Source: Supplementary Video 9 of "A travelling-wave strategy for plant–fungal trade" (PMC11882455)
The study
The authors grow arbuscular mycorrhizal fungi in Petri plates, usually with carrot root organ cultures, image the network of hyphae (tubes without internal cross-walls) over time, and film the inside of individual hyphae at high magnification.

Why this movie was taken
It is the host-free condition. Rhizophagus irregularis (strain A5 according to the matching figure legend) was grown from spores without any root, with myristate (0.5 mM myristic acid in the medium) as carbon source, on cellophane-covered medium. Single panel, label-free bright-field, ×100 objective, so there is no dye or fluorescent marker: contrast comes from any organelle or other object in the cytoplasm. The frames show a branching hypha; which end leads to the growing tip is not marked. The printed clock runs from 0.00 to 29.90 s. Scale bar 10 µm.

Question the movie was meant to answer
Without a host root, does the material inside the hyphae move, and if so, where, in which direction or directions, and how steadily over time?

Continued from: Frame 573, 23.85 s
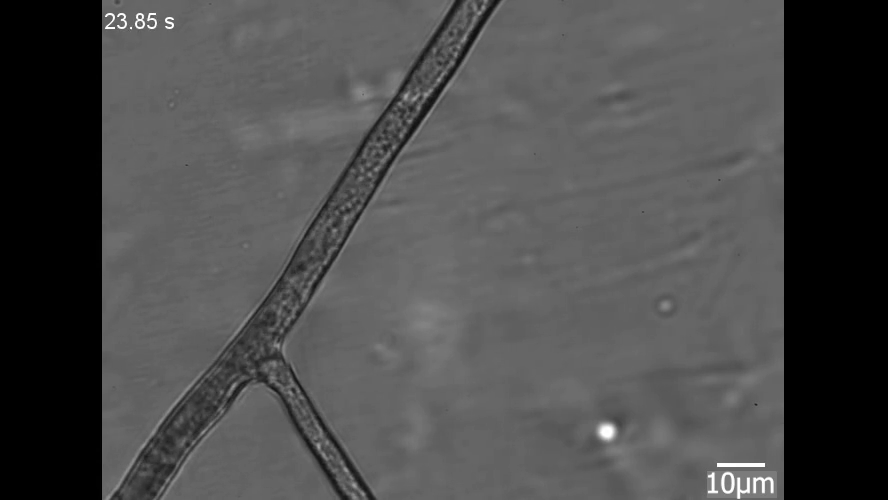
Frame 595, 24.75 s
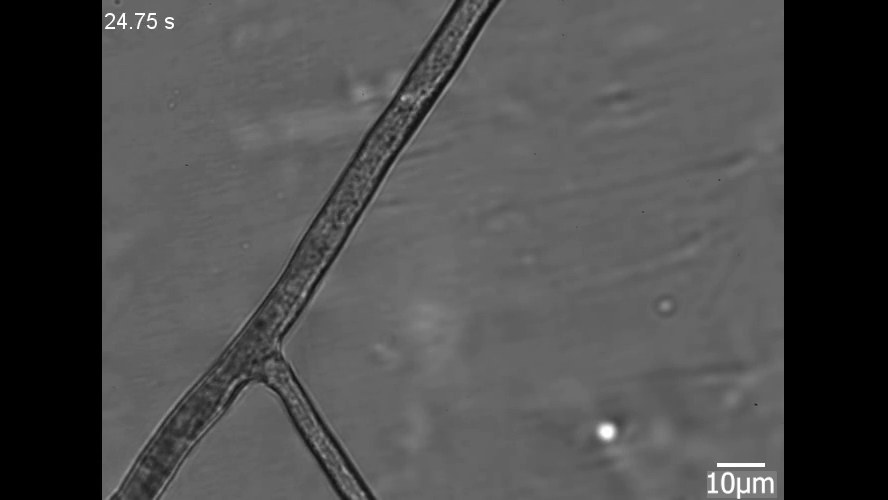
The stream is again directed toward the junction from above (about 0.8 µm/s) and outward beyond it (about 1 µm/s), but now the thin arm leads. Its contents run toward the junction at about 2 µm/s on average, with some granules at about 4 µm/s, the fastest delivery it has shown, only a few seconds after it was nearly still. The arms therefore share a flow, yet each varies in its own way. Beyond the junction, the dense cargo breaks into dark clumps separated by paler cytoplasm by about 24.6-24.75 s.

A dark body just above the junction is distinct again, about 3 µm nearer the junction than at 23.5 s. If it is the one that lingered there, it swings back and forth with the stream, which fits a slowly carried or loosely held organelle better than a fixed tether. At the thin arm's mouth, the dark curved edge fades while the pale patch stays, becoming smaller and less sharply bounded. A deformable vacuole still fits, but so does a loose organelle cluster.

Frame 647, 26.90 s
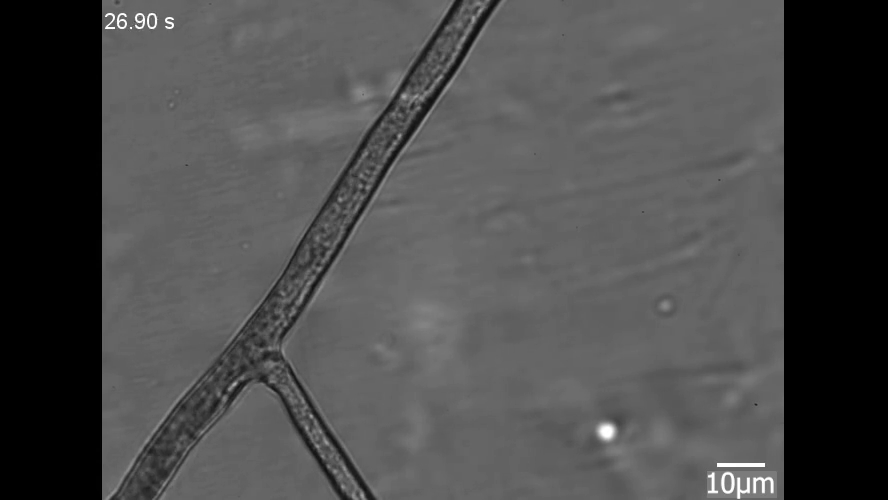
The stream turns a third time within a few seconds. Movement toward the junction from above and outward beyond it continue at about 0.7 µm/s until about 26 s, then both parts swing over at about 26.4-26.7 s, so that by 26.90 s the contents begin to pass the other way, up through the junction. The thin arm keeps delivering toward the junction throughout, slowing from about 1.5 to 0.8 µm/s, so it does not reverse with the thick hypha. Single granules can be followed along it for about 10 µm. Just above the junction, the smoother cytoplasm fills with fine, distinct grains by about 25.5 s; beyond it, the dark clumps give way to a more even mix.

At the thin arm's mouth, the pale patch persists, and a dark edge facing the thick hypha is clear again by 26.5-26.90 s. Its return to nearly the same place favours a lasting boundary, perhaps a deformable vacuole's margin or a wall fold moving in and out of focus. Since the thin arm keeps delivering behind it, the boundary probably does not seal the mouth.

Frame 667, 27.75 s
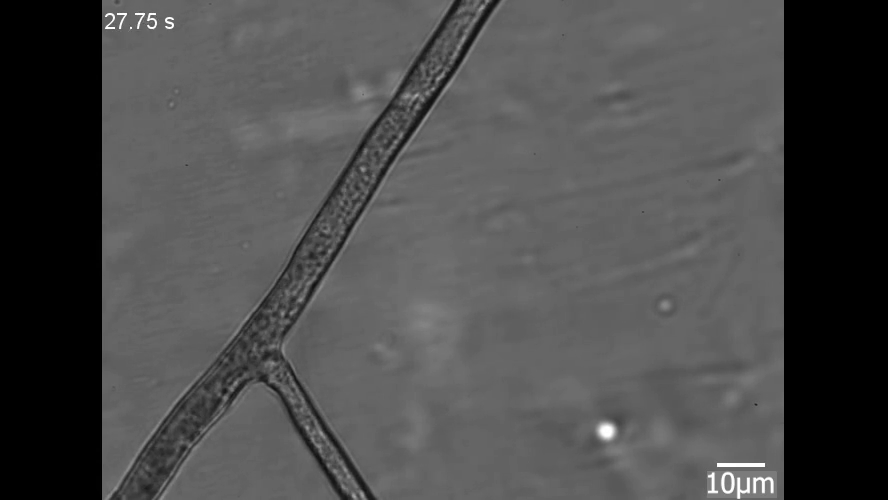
The fungus now streams from the far part of the thick hypha back through the junction: contents beyond it move toward it at about 0.7 µm/s and those above move away at about 1 µm/s. In the thin arm, delivery toward the junction dies out, and the net movement reaches zero at about 27.7 s. In the thick hypha, about 27 µm above the junction, a small pale round body stands out from about 27.25 s and looks ring-like by 27.65-27.75 s. It stays within about 0.3 µm while grains around it move on at 1-2 µm/s, and a similar body farther up is carried about 1 µm in under half a second. The still one is probably tethered or in slow cytoplasm; it could be a small vacuole or a lipid droplet.

Just above the junction, the fine grains become coarser and darker, continuing the uneven loading. At the thin arm's mouth, the pale patch and its dark edge both persist, supporting a lasting boundary there.

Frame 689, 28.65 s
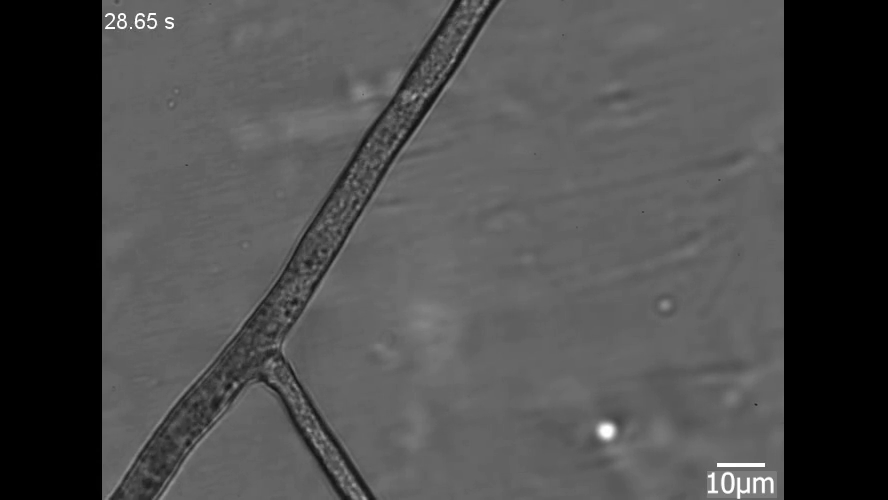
All three arms now run opposite to their direction during the strong flow of the first half. Contents beyond the junction move toward it at about 1.8 µm/s, almost without counter-traffic, and on up the thick hypha away from the junction at about 1.5 µm/s. In the thin arm the net movement has turned as well: granules creep away from the junction at about 0.5 µm/s, the first sustained outflow into that arm. Just above the junction, the dense, coarse mix thins to paler cytoplasm carrying a few distinct dark bodies by 28.5-28.65 s.

Small pale and dark bodies along the wall just beyond the junction, on the thin arm's side, shift about 1 µm toward the junction between about 28.15 and 28.65 s. They are thus carried along, not held. At the thin arm's mouth, the pale patch persists, but its dark edge strengthens near 28.15 s and then softens as a fine pale line appears beside it. A deformable vacuole margin or a wall fold shifting in focus still fits.

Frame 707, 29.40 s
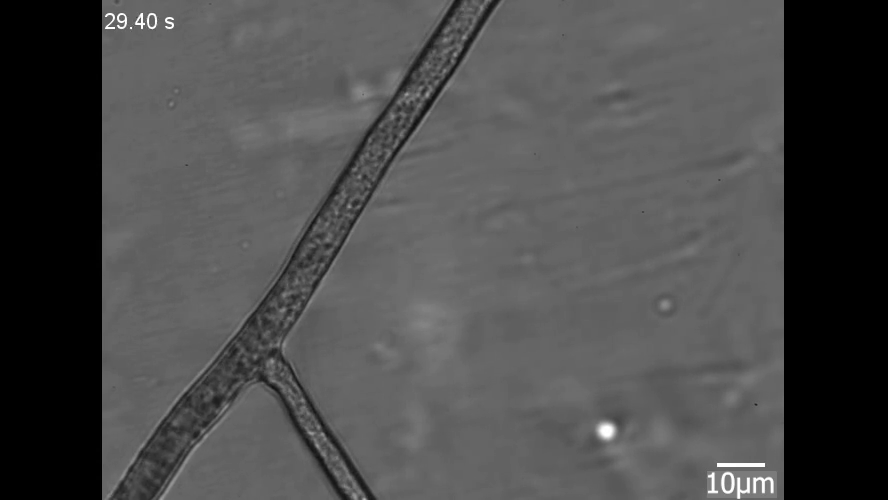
The stream strengthens in its new direction: toward the junction from beyond it at nearly 2 µm/s, away from it above at up to 2 µm/s, with hardly any visible counter-stream. The thin arm's contents keep drifting away from the junction at about 0.5 µm/s. With the opposing traffic so sparse, bulk flow probably dominates now, or motor-driven granules are simply being swept along.

Just above the junction, two neighbouring dark bodies move only about 0.5 µm away from it from 28.65 to about 29.0 s, at roughly 1 µm/s, and one can be followed to about 29.25 s at a similar pace. They travel with the stream but more slowly than its average, as expected of larger organelles dragging near the wall, before being lost among coarser, streaky cargo by 29.40 s.

Beyond the junction, the dark clumps merge into a more even mix, and the pale patch persists at the thin arm's mouth.

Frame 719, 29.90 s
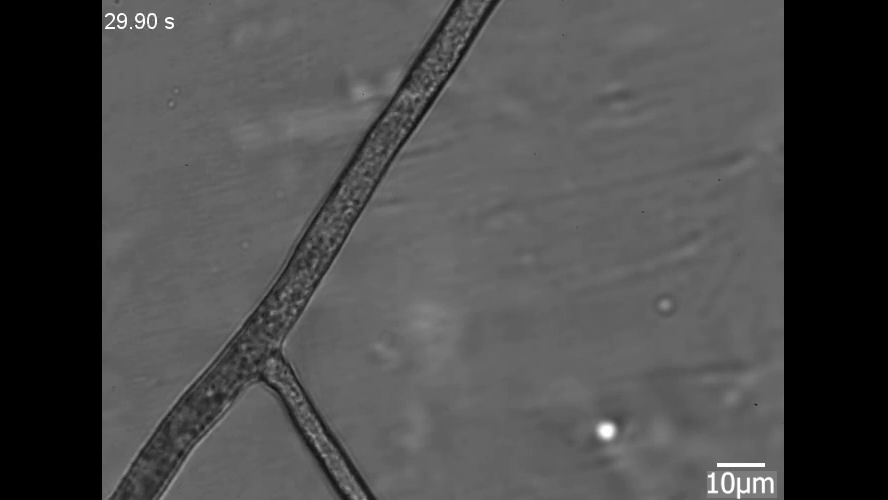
The fungus is still streaming without its host when the recording ends at 29.90 s: through the junction and up the thick hypha at about 2 µm/s, and slowly away from the junction in the thin arm. Beyond the junction, a small pale body beside a dark one, visible by about 29.65 s, shifts a fraction of a micrometre toward the junction, about what the stream would carry it in that time, so it need not be tethered. Just above the junction, the coarse, streaky cargo breaks into finer, more distinct grains. The pale patch at the thin arm's mouth persists.

Over about 30 s, then, this host-free hypha moves its contents in both directions within the thick hypha, and its net stream reverses several times, each time on both sides of the junction together from 19 s on. The thin arm mostly delivers toward the junction, stalls for about 3 s, and turns outward only at the end. A root is not needed for movement on this timescale. The joint reversals suggest bulk flow and the counter-streams suggest motors, but nothing here separates myristate from spore reserves as fuel.

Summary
This *Rhizophagus irregularis* hypha is a tube about 8-9 µm wide with a side arm of about 5 µm, with no cross-wall seen. Without a root, and with only myristate and spore reserves as possible carbon sources, its organelles stream throughout the recording (0-29.90 s), mostly at 1-4 µm/s and at most about 6 µm/s, while the walls stay put. Changes this fast are hard to explain by diffusion alone.

The net stream in the thick hypha reverses. Above the junction it runs away from the junction at 0-5 s, toward it at about 6-18 s (strongest near 12-14 s), away at 19-23.5 s, toward it until about 26.4 s, then away to the end. Beyond the junction it runs the opposite way, so contents pass through, and from 19 s both parts turn together within about 0.3 s. Granules running against the net stream share the tube for much of the time. The thin arm mostly delivers toward the junction, nearly stops at about 17-20 s, resumes strongly near 24 s and turns outward after about 27.7 s.

Joint reversals point to pressure-driven bulk flow, and opposing streams to motors; probably both act. The cargo is patchy, and some organelles lag: a dark cluster sits in the crotch until it loosens around 8 s, and a dark body above the junction swings back and forth by only a few micrometres at 17-25 s.

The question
Yes, material moves without a host root, in all three arms. It moves in both directions: opposing granules cross within the thick hypha, most clearly at about 0-5 s beyond the junction and 5-18 s above it. The lane beside the wall on the thin arm's side is then mainly directed toward the junction, while the other side is mixed.

It is not steady. Mean speed in the thick hypha ranges from near zero at each reversal to about 2.4 µm/s above the junction and 3.5 µm/s beyond it at 12-13 s, and the thin arm stalls for about 3 s. The outflow beyond the junction at 12 s roughly matches the inflow from the other two arms, so the thin arm probably exchanges material with the thick hypha, though no organelle was followed across its mouth. Since the tip's position is unknown, these directions cannot be called tipward or spore-ward. With no rooted or myristate-free comparison here, the movie cannot show whether transport is normal or which carbon source supports it.

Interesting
1. The thick hypha's net stream reverses at about 19, 23.5 and 26.5 s on both sides of the junction. Pressure changes elsewhere in the mycelium, from growth or water uptake, may push the contents to and fro over motor-driven traffic. I am confident of the reversals, less of the cause. Filming connected hyphae while applying osmotic steps or cytoskeletal inhibitors would separate the two.

2. The thin arm's mouth repeatedly holds pale material, including a bar at 15.3-16.25 s that breaks up by 18.10 s, and the arm stalls at about 17-20 s. A deformable vacuole may act as a partial valve, but the thick hypha slows at the same time, so the link is weak. A vacuole dye with tracked particles would test it.

3. The wall's edge on the thin arm's side, and a pale strip beside it, change with the flow: the strip brightens when the stream above the junction runs toward it and fades when it runs away. The tube may tilt or rise slightly as pressure changes. Confidence is moderate, since this is an optical signal. Focal stacks taken through a reversal would show whether the tube moves.

